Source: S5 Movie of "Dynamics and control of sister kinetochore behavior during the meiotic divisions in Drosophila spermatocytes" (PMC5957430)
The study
The authors film living Drosophila melanogaster spermatocytes in cultured cysts, track their kinetochores in 3D through both meiotic divisions, and test which factors control how kinetochores and chromosomes move.

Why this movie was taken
It follows meiosis I after spermatocyte-specific RNAi against Spc105, a kinetochore protein, to test the part kinetochores play in chromosome movement. The cell expresses Cid-EGFP (centromeres, apparently the green signal) and His2Av-mRFP (histone, chromosomes, apparently the magenta signal). Coloured spots added by tracking software mark kinetochores by chromosome: X bright red, Y light red, chromosome 2 bright and light yellow, chromosome 3 bright and light blue, chromosome 4 bright and light green. Thin white lines trailing the spots are probably recent tracks; the caption does not explain them. Single panel; each frame is a deconvolved maximum projection of 49 planes 300 nm apart, one every 10 s. The printed clock (h:mm:ss) runs from 0:00:00 to 0:34:10. Scale bar 3 µm.

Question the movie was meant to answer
How do the centromeres and chromosomes move during meiosis I when Spc105 is depleted, and where do they end up?

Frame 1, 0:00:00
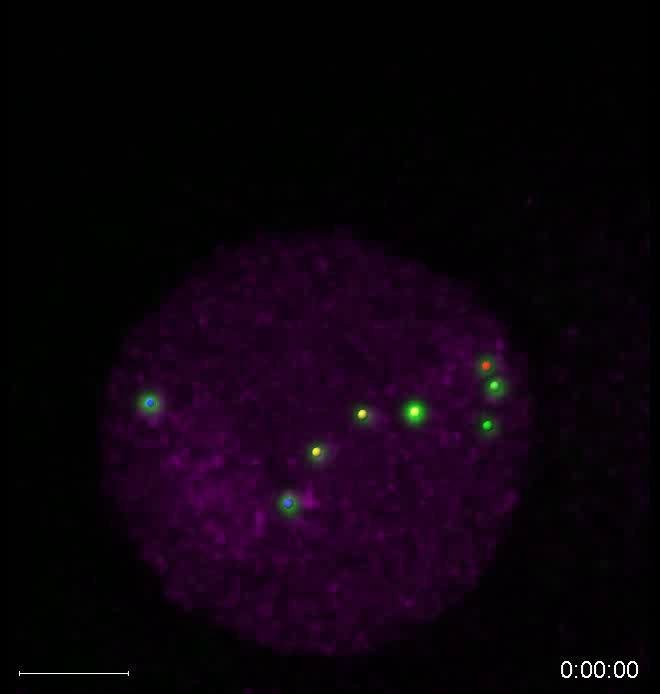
This is the nucleus of a primary spermatocyte before meiosis I, about 12 µm across. His2Av-mRFP marks the histones and Cid-EGFP the centromeres, where kinetochores assemble. Normally, once the nuclear envelope opens, spindle microtubules capture the kinetochores. Each pair of sister kinetochores acts as one unit, the two homologs of a bivalent attach to opposite poles, and anaphase I pulls them apart. *Drosophila* males do this without crossovers; other work shows that dedicated conjunction proteins hold the homologs together. Spc105, the KNL1 homolog, helps build the outer kinetochore that grips microtubules and supports checkpoint signalling. Depleting it asks which movements need that grip, and which could come from other forces on the chromosomes.

The cell still appears to be in late prophase I. Histone signal fills a round nucleus with only faint denser patches, so the chromatin is barely condensed and the envelope is probably intact. Eight centromere foci are visible, as expected for four bivalents with sister centromeres unresolved. The two chromosome 3 centromeres lie far apart, so their homologs are not joined there. The brightest Cid focus is the Y by elimination. Any Spc105 defect has yet to show, since spindle attachment has probably not begun.

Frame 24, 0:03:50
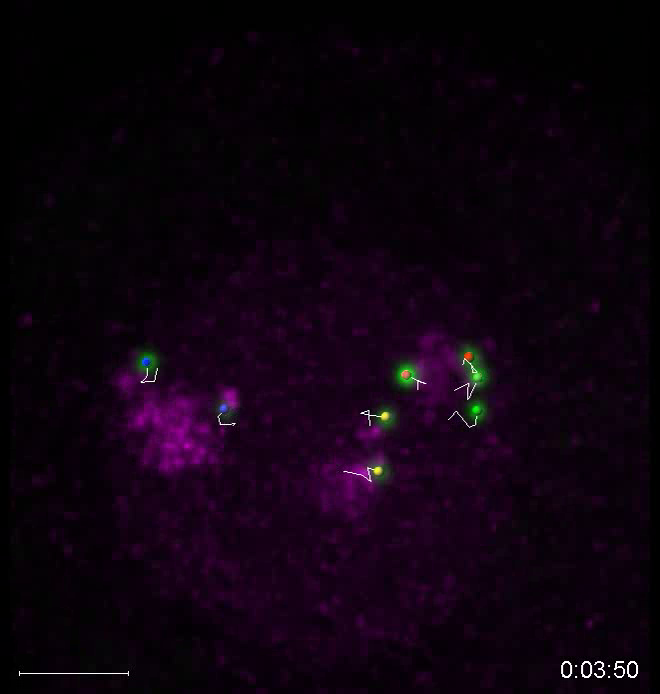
The spermatocyte is entering division: chromatin condenses and the nuclear envelope becomes permeable. The round nuclear edge is still clear at about 2:30, but by 3:50 the diffuse His2Av has dimmed, the boundary has blurred and faint signal reaches the surrounding cytoplasm. Unbound histone is probably leaking out as the barrier opens. The chromatin left behind forms compact masses: chromosome 3, chromosome 2, and a group containing X, Y and the fourth chromosomes, consistent with bivalents condensing within separate territories.

One chromosome 3 centromere moved toward its homolog, roughly halving their projected separation from 4.7 to 2.5 µm. About half of this came by 2:30, before the boundary faded, so condensing chromatin probably drew it in, although cytoskeletal forces could contribute. One chromosome 2 centromere also shifts about 1.7 µm toward the sex-chromosome group, so the nearest centromeres of chromosomes 2 and 3 part from 1.6 to 4.4 µm. The others mostly make short, reversing steps, and no homologs move steadily apart. That is not yet evidence of an Spc105 defect, because microtubules are only now likely to be gaining access.

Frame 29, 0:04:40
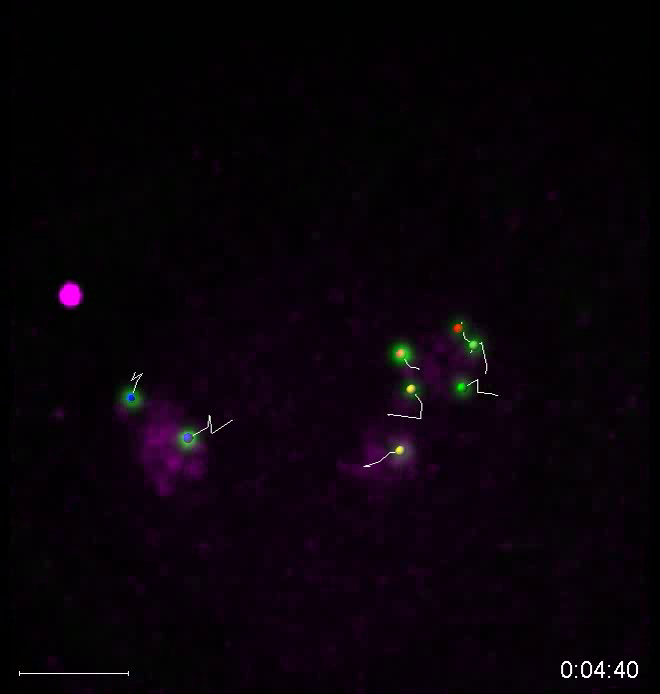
The chromosomes are moving as whole bivalents, and no homologs are being pulled toward opposite poles. The chromosome 3 centromeres shift to one side of the nucleus while X, Y and both fourth chromosomes shift the opposite way on the far side. That pattern fits a turn of roughly 10° of the whole nuclear contents, perhaps driven by forces from outside, though separate movements could mimic it in projection.

Two movements exceed such a turn. Both chromosome 2 centromeres travel about 1 µm toward the sex-chromosome group, keeping about 1.6 µm apart, so one force probably moves the bivalent as a unit. The inner chromosome 3 centromere moves in to its chromatin, bringing the homologous centromeres to about 1.9 µm, probably through continued condensation.

Diffuse histone keeps evening out between nucleus and cytoplasm until 4:30; the abrupt final dimming probably reflects intensity rescaling around a bright spot outside the chromatin. Early microtubule contact is possible, but an Spc105 effect cannot yet be judged.

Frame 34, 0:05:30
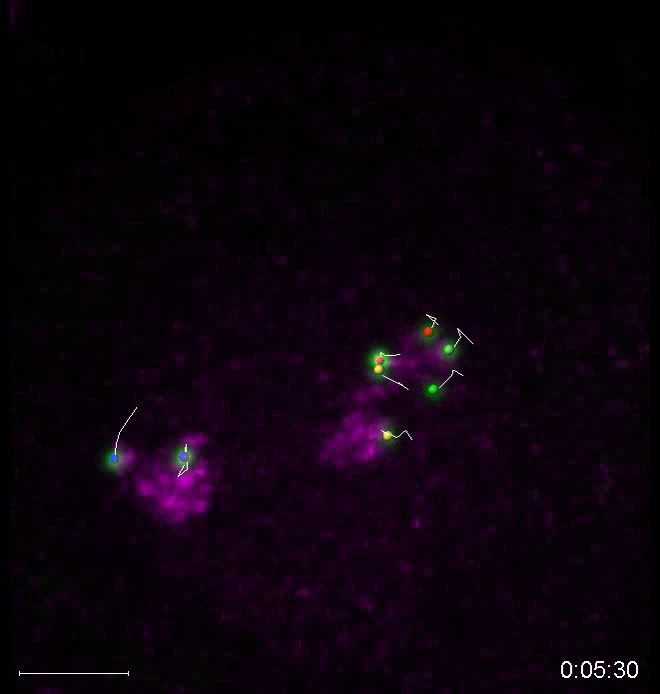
The bivalents are now being moved separately, each largely as a unit, and no homologs are being drawn to opposite poles. X, Y and both fourth-chromosome centromeres drift together about 0.6 to 0.8 µm toward chromosome 3, keeping nearly the same arrangement. They no longer move opposite to it, so a turn of the whole nucleus cannot explain this interval.

The chromosome 3 centromeres move most. The inner one runs about 1 µm along its chromatin by 5:00, then largely reverses. The outer one then advances about 1.5 µm in 30 s, yet they stay roughly 2 µm apart: their axis pivots while the chromatin mass hardly shifts. One chromosome 2 centromere moves about 1 µm, to beside Y in projection, with faint chromatin trailing behind it.

Transient microtubule contacts could drive such fast, reversing motion, but it does not require them. In the same study's colcemid-treated cell, centromeres make steps just as long relative to nuclear size, so flows or knocks from surrounding cytoplasm could be enough. Chromatin brightening follows loss of the bright spot, supporting rescaling rather than sudden condensation.

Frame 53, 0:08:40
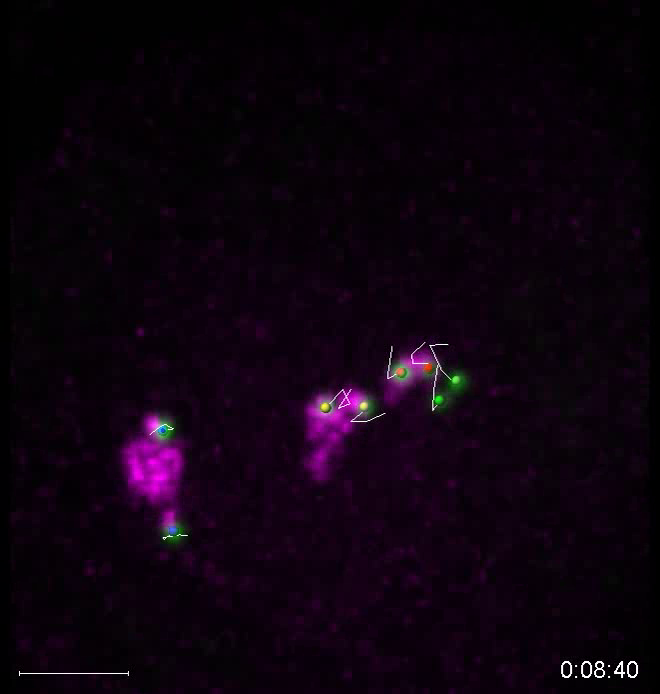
The chromosome 3 bivalent is drawn out, with its homologs still joined. Between 6:30 and 7:00 the two centromeres each travel about 1.7 µm in opposing directions, swinging the bivalent's axis by roughly 65° and widening their separation from 2.4 to 3.3 µm. The new axis then largely holds, and the separation eases to 2.8 µm. Chromatin narrows toward each centromere, so force may act at or near both. At its peak this matches the span of chromosome 3 on the metaphase plate in the study's control cell, so brief opposing pull is possible. However, autosomes in the colcemid-treated cell occasionally reach the same span relative to nuclear size, so it is not proof of bipolar attachment.

Chromosome 2 behaves differently: both centromeres stay 0.4 to 1.1 µm apart at one end of its chromatin from 7:00, with the rest trailing behind. That could mean both face one pole, or that little force acts on them. The X and Y centromeres also close from 1.5 to 0.8 µm, so neither pair shows sustained stretch. Tension is therefore at most local to one bivalent, and this is not yet a clear Spc105 defect.

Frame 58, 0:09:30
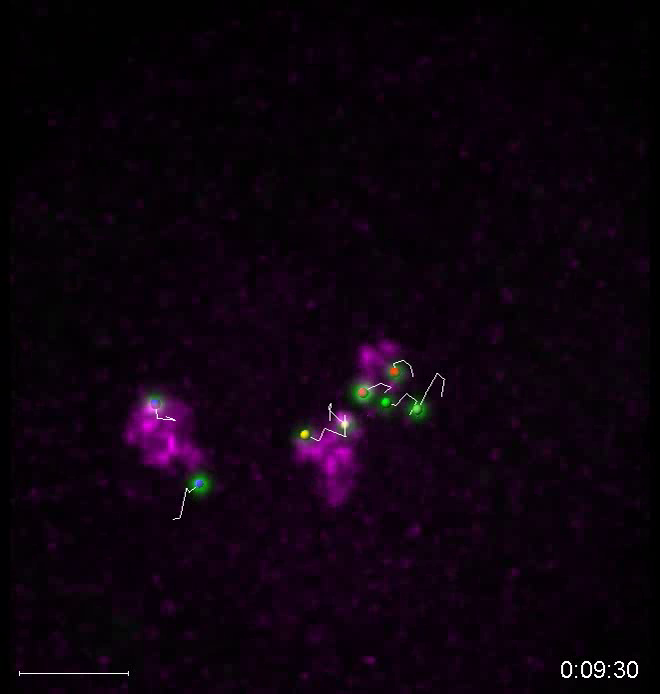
The chromosome 3 bivalent partly loses its extension and then regains it. Its centromeres stay about 2.7 µm apart until 9:00; the one on the narrow chromatin strand then jumps about 0.8 µm inward within 10 s while its homolog barely moves. Elastic recoil after a microtubule grip slips would look like this, but tilting in depth would also shorten the projected distance. Separation recovers from 1.9 to 2.5 µm by 9:30, mostly as the homolog moves outward, through renewed pulling or further turning.

Chromosome 2 swivels rather than stretching: its tracks show the two centromeres swapping sides in roughly a half-turn, never more than about 1.1 µm apart and at the same end of the chromatin. Nothing here requires attachment, since bivalents in the study's colcemid-treated cell also turn freely. X, Y and the fourth-chromosome centromeres travel 0.9 to 1.5 µm toward chromosome 2, with the sex chromatin trailing. Weakened attachment from Spc105 depletion is plausible, but normal error correction also releases attachments.

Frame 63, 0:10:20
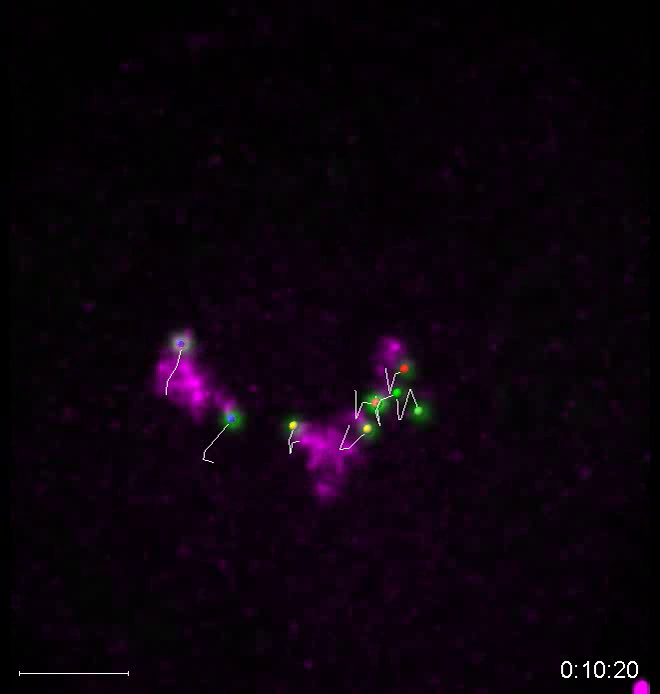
Chromosome 2 opens out. Its centromeres, previously close together, spread almost steadily from about 1.3 µm at 9:50 to 2.0 µm, and the chromatin draws out into a narrow corner at each while the bulk trails behind. Opposing pull through surviving kinetochore function could do this. Yet the span is only about half that of a bi-oriented chromosome 2 in the study's control cell, relative to nuclear size, and lies within the range seen after colcemid, so the bivalent may simply be turning into the plane of view and relaxing.

Chromosome 3 travels as a unit. Both centromeres cover nearly 2 µm in the same direction, obliquely to their axis, yet stay about 2.2 to 2.5 µm apart. The other chromosomes do not share this drift, so the bivalent itself is being moved. Its axis lies roughly 55° from that of chromosome 2, so the bivalents are not aligned between common poles, at least in projection.

X, Y, both fourth-chromosome centromeres and the nearby chromosome 2 centromere lurch together about 0.7 to 0.9 µm at 9:50; most of this reverses by 10:10. Shared microtubules or a local flow could move them together, and the X–Y pair shows no comparable widening.

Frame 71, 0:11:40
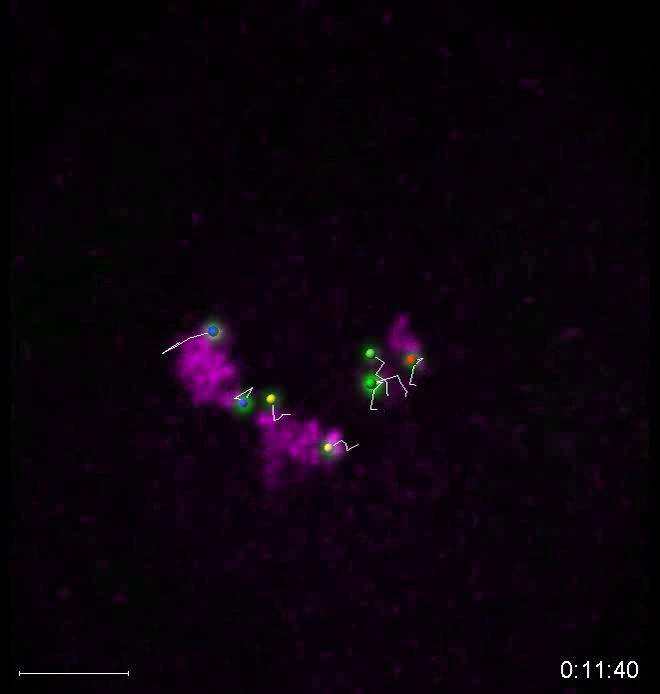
Chromosomes 2 and 3 keep their span but cannot hold a fixed orientation, so they share no stable spindle axis. The chromosome 2 centromeres dip to about 1.6 µm apart, then hold at 1.9 to 2.1 µm while their axis turns about 40°; the trailing chromatin is increasingly drawn into the span between them. The chromosome 3 centromeres stay 2.1 to 2.5 µm apart as their axis swings one way until 11:20, then back after the outer centromere runs about 1.5 µm in 30 s. Their axes briefly run nearly parallel, then diverge to about 25°.

The facing centromeres of the two bivalents close from 1.7 to 0.8 µm. Shared microtubules could draw them together, though depth is hidden in projection. Meanwhile the X, Y and fourth-chromosome group separates from chromosome 2. X and Y hold steadily about 1.2 to 1.3 µm apart.

These spans do not by themselves report tension: homologous centromeres held by conjunction alone lie about as far apart, relative to nuclear size, in the study's colcemid-treated cell. In its control cell, bi-oriented bivalents are clearly wider and barely turn. Opposing pull here is therefore weak or absent, as reduced Spc105 would predict, although normal bivalents also reorient before they settle.

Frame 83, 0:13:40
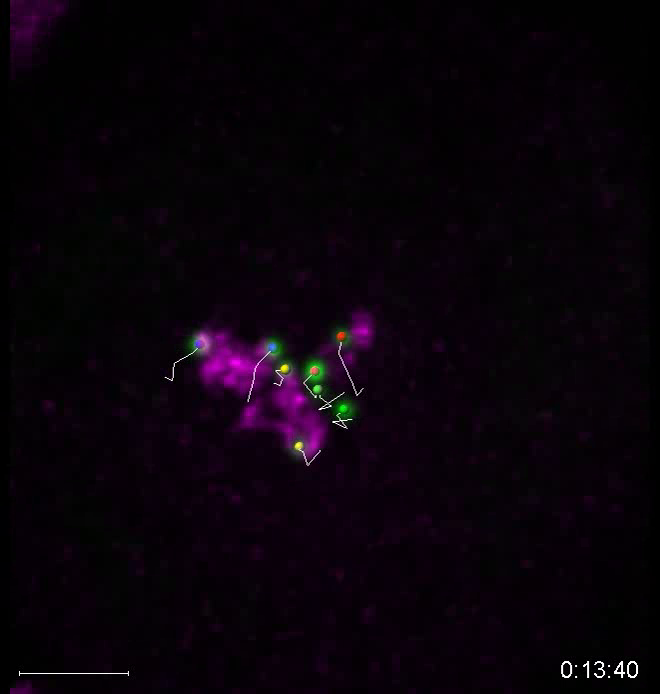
The bivalents are gathering into one cluster, but their homolog axes do not line up. Between 12:00 and 13:20 the X, Y and fourth-chromosome group travels toward the autosomes, closing the gap between Y and the nearest chromosome 2 centromere from about 2.0 to 0.8 µm. Most of the sex chromatin trails behind, so pulling may act at or near the centromeres. The facing chromosome 2 and 3 centromeres stay 0.7 to 0.9 µm apart, perhaps because they share microtubules, though depth is hidden.

Centromeres stay about 1.9 to 2.3 µm apart in both autosomes. Yet their axes, nearly parallel at 12:00, swing in opposite directions until almost perpendicular. X then runs about 1.2 µm in 20 s, pivoting the X–Y axis by roughly 40° while their separation holds near 1.2 µm.

The chromosomes are being moved without stable attachment along one spindle axis. Gathering need not be spindle-driven: in the colcemid-treated cell of the same study the two groups of bivalents also drew together, though more slowly. Reduced Spc105 could explain the missing co-orientation, but delayed normal alignment remains possible.

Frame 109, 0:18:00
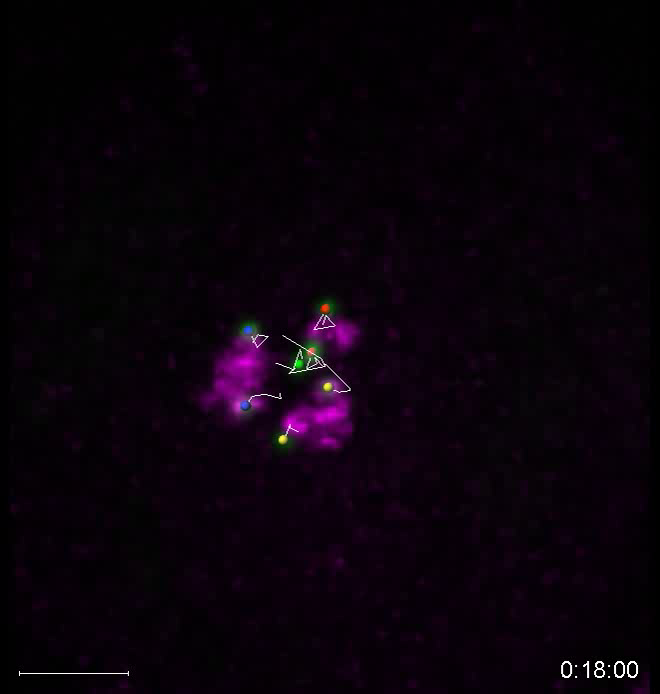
Chromosome 2 loses its span and then regains it. Its centromeres close from 2.1 to about 1.1 µm by 15:10 and only 0.5 µm at 15:40, then stay variable, near 0.8 µm again at 16:30. In the last 40 s of that period both travel about 1 µm toward X and Y with chromatin trailing. By 17:20 one centromere has moved back out and separation reaches about 1.9 µm. Loss and recovery of opposing pull would do this, but so would the bivalent tilting in depth and back.

Chromosome 3 shortens less, to about 1.6 µm, then swings roughly 60 to 70° between 16:30 and 18:00 and re-extends to 2 µm. X and Y mostly stay 1.0 to 1.4 µm apart with a steadier axis.

A spindle-shaped cell plan is now apparent: the faint diffuse Cid-EGFP background forms two bands of cytoplasm flanking the chromosomes, as in the study's control cell, where such bands run parallel to the later anaphase axis. X–Y lies near that direction, and by 18:00 the three homolog axes are within about 40° of each other. However, the bivalents remain staggered around a chromatin-poor centre, not gathered at one equator. A bipolar spindle has probably formed, while reduced Spc105 leaves the autosomes poorly held on it; slow normal correction is also possible.

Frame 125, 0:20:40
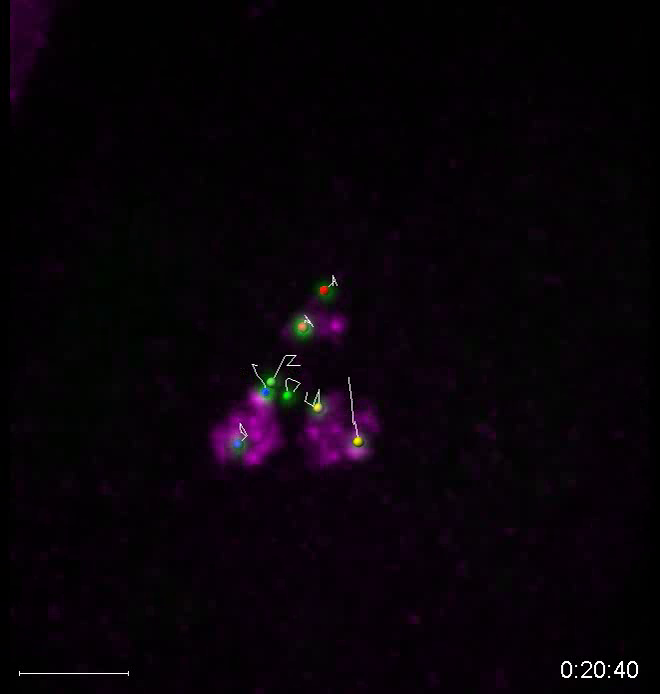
The common axis that seemed to be emerging does not last. At 18:50 the centromere pairs of all four bivalents, including chromosome 4, lie within roughly 25 to 30° of one another and near the direction of the flanking cytoplasmic bands. The three larger bivalents stay loosely aligned for only about a minute. Chromosome 2 then turns by about 110°: one centromere moves inward, and the other runs around the chromatin, covering over 1 µm in the last 30 s. Their separation falls from 1.8 to 1.2 µm, recovering only to about 1.4 µm, and the chromatin looks rounder.

Chromosome 3 holds about 2 µm until 19:50, then shortens to 1.6 µm as its axis swings back. It ends nearly parallel to X–Y, which stays about 1.2 µm apart, but almost perpendicular to chromosome 2.

Both autosomes and the fourth chromosomes move away from the sex bivalent, widening the gap between Y and the nearest chromosome 2 centromere from about 1.1 to 2.3 µm. In the study's control cell, bivalents that have lined up barely turn afterwards. Losing orientation so soon suggests this alignment was never secured by attachment, as reduced Spc105 could cause; with freely turning bivalents it may also have been chance.

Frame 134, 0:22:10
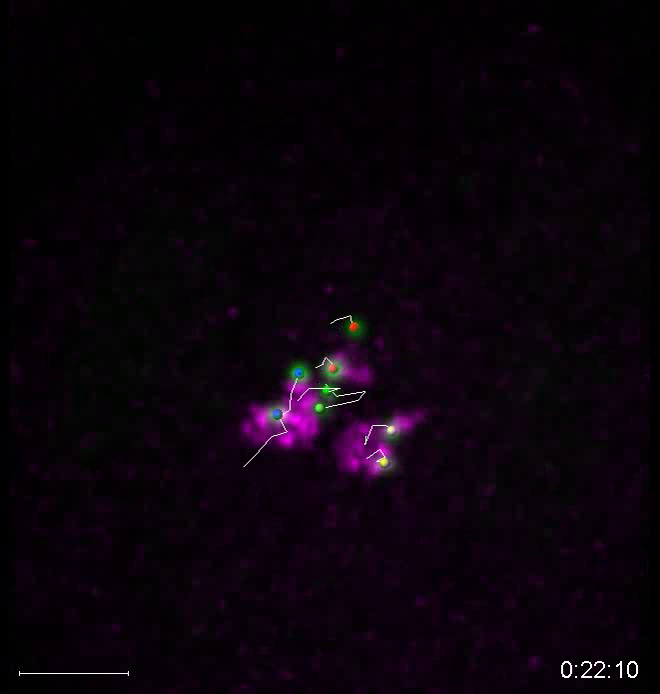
The autosomes lose span, and the homolog axes line up again only for a moment. Chromosome 2 swings about 50° and measures about 1.7 µm at 21:10. Its centromeres then move inward to about 0.4 µm apart by 21:40 and reopen to roughly 0.9 to 1.1 µm, on the side of the chromatin facing away from chromosome 3. Loss of grip followed by partial recapture could explain this, although tilt in depth could exaggerate or produce the collapse.

Chromosome 3 stays mostly near 1.6 µm, then after 21:40 both centromeres run about 1 µm toward Y within 20 to 30 s with their chromatin, and separation falls to 1.3 µm. The whole bivalent is therefore moved from one side. The sex bivalent travels about 1.3 µm toward the autosomes, still holding 1.2 to 1.4 µm.

At 22:10 all four axes lie within roughly 17° of one another, close to the direction of the flanking cytoplasmic bands, but the larger bivalents have been co-aligned for barely 20 s. The nearest chromosome 2 and 3 centromeres have meanwhile doubled their distance to 3 µm. X–Y has kept near the band direction for several minutes, so the spindle may orient this bivalent; such a brief match of the others does not show that a shared spindle direction acts on them.

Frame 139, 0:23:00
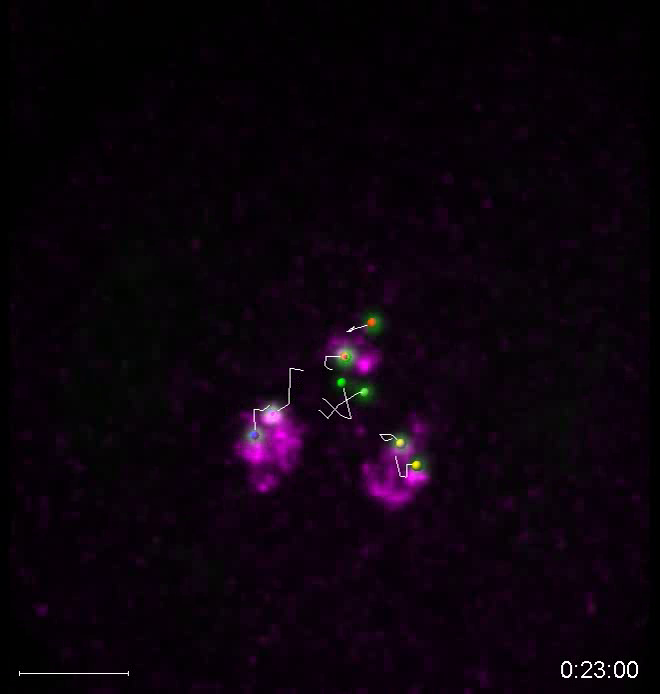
Chromosome 3 now shortens too, so neither autosome shows sustained opposing pull. Its centromeres stay near 1.3 µm apart until 22:30. The inner one then runs about 1.3 µm away from the sex bivalent while its homolog moves less, and separation falls to 0.8 µm. Both end on the side of the chromatin nearer the sex bivalent, and the mass rounds up. Loss of grip on one side, with recoil toward the chromatin, could explain this, although tilt in depth could add to the shortening.

Chromosome 2 opens to about 1.4 µm by 22:40, then falls back to 0.7 µm. Its axis turns nearly 50°, ending the recent co-alignment, while chromosome 3 swings away from the X–Y direction and returns to it; X–Y dips to 0.9 µm but recovers.

The autosomes drift further apart, to about 3.6 µm between nearest centromeres, and chromosome 3 moves to 2.5 µm from Y. Whole bivalents are dispersing about 20 minutes after the nuclear barrier opened, with no visible homolog separation. In the study's control cell they lie packed in a stable plate at this stage, so attachments are probably too weak here to gather them on the spindle, as reduced Spc105 would predict.

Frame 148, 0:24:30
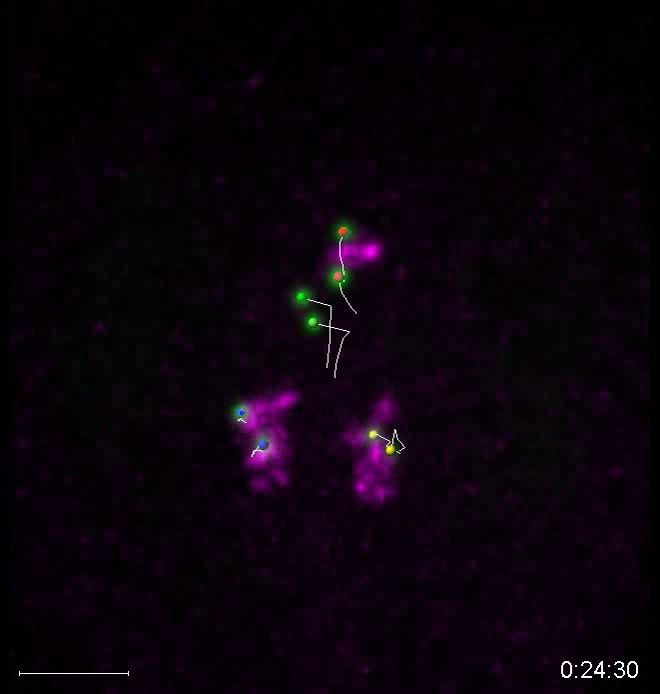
The sex bivalent and the fourth chromosomes now travel directionally away from the autosomes, each with its homologs moving the same way. X and Y shift about 1 µm by 23:20, pause, then move steadily at nearly 2 µm/min from 23:40. X leads and the pair holds about 1.2 µm, so it is carried intact. The fourth-chromosome centromeres hardly advance until 23:40, then run roughly 2.5 µm in 50 s and draw level with Y, ending 0.8 µm apart. This difference in timing and speed argues against simple towing by the sex bivalent and for transport along a shared route, probably microtubules leading toward one pole. The route runs close to the direction of the cytoplasmic bands that flank the spindle, as expected. Motors or weak residual kinetochore attachments could drive it.

The autosomes barely shift, excluding whole-cell drift. Chromosome 3 holds about 1 µm and chromosome 2 mostly 0.3 to 0.6 µm, so neither is stretched. The gap from Y to the nearest chromosome 2 centromere reaches 4.4 µm. Earlier wandering was no greater, relative to nuclear size, than in the study's colcemid-treated cell; a sustained one-way run that opens the gap between groups is the clearest sign so far of spindle-driven movement under Spc105 depletion.

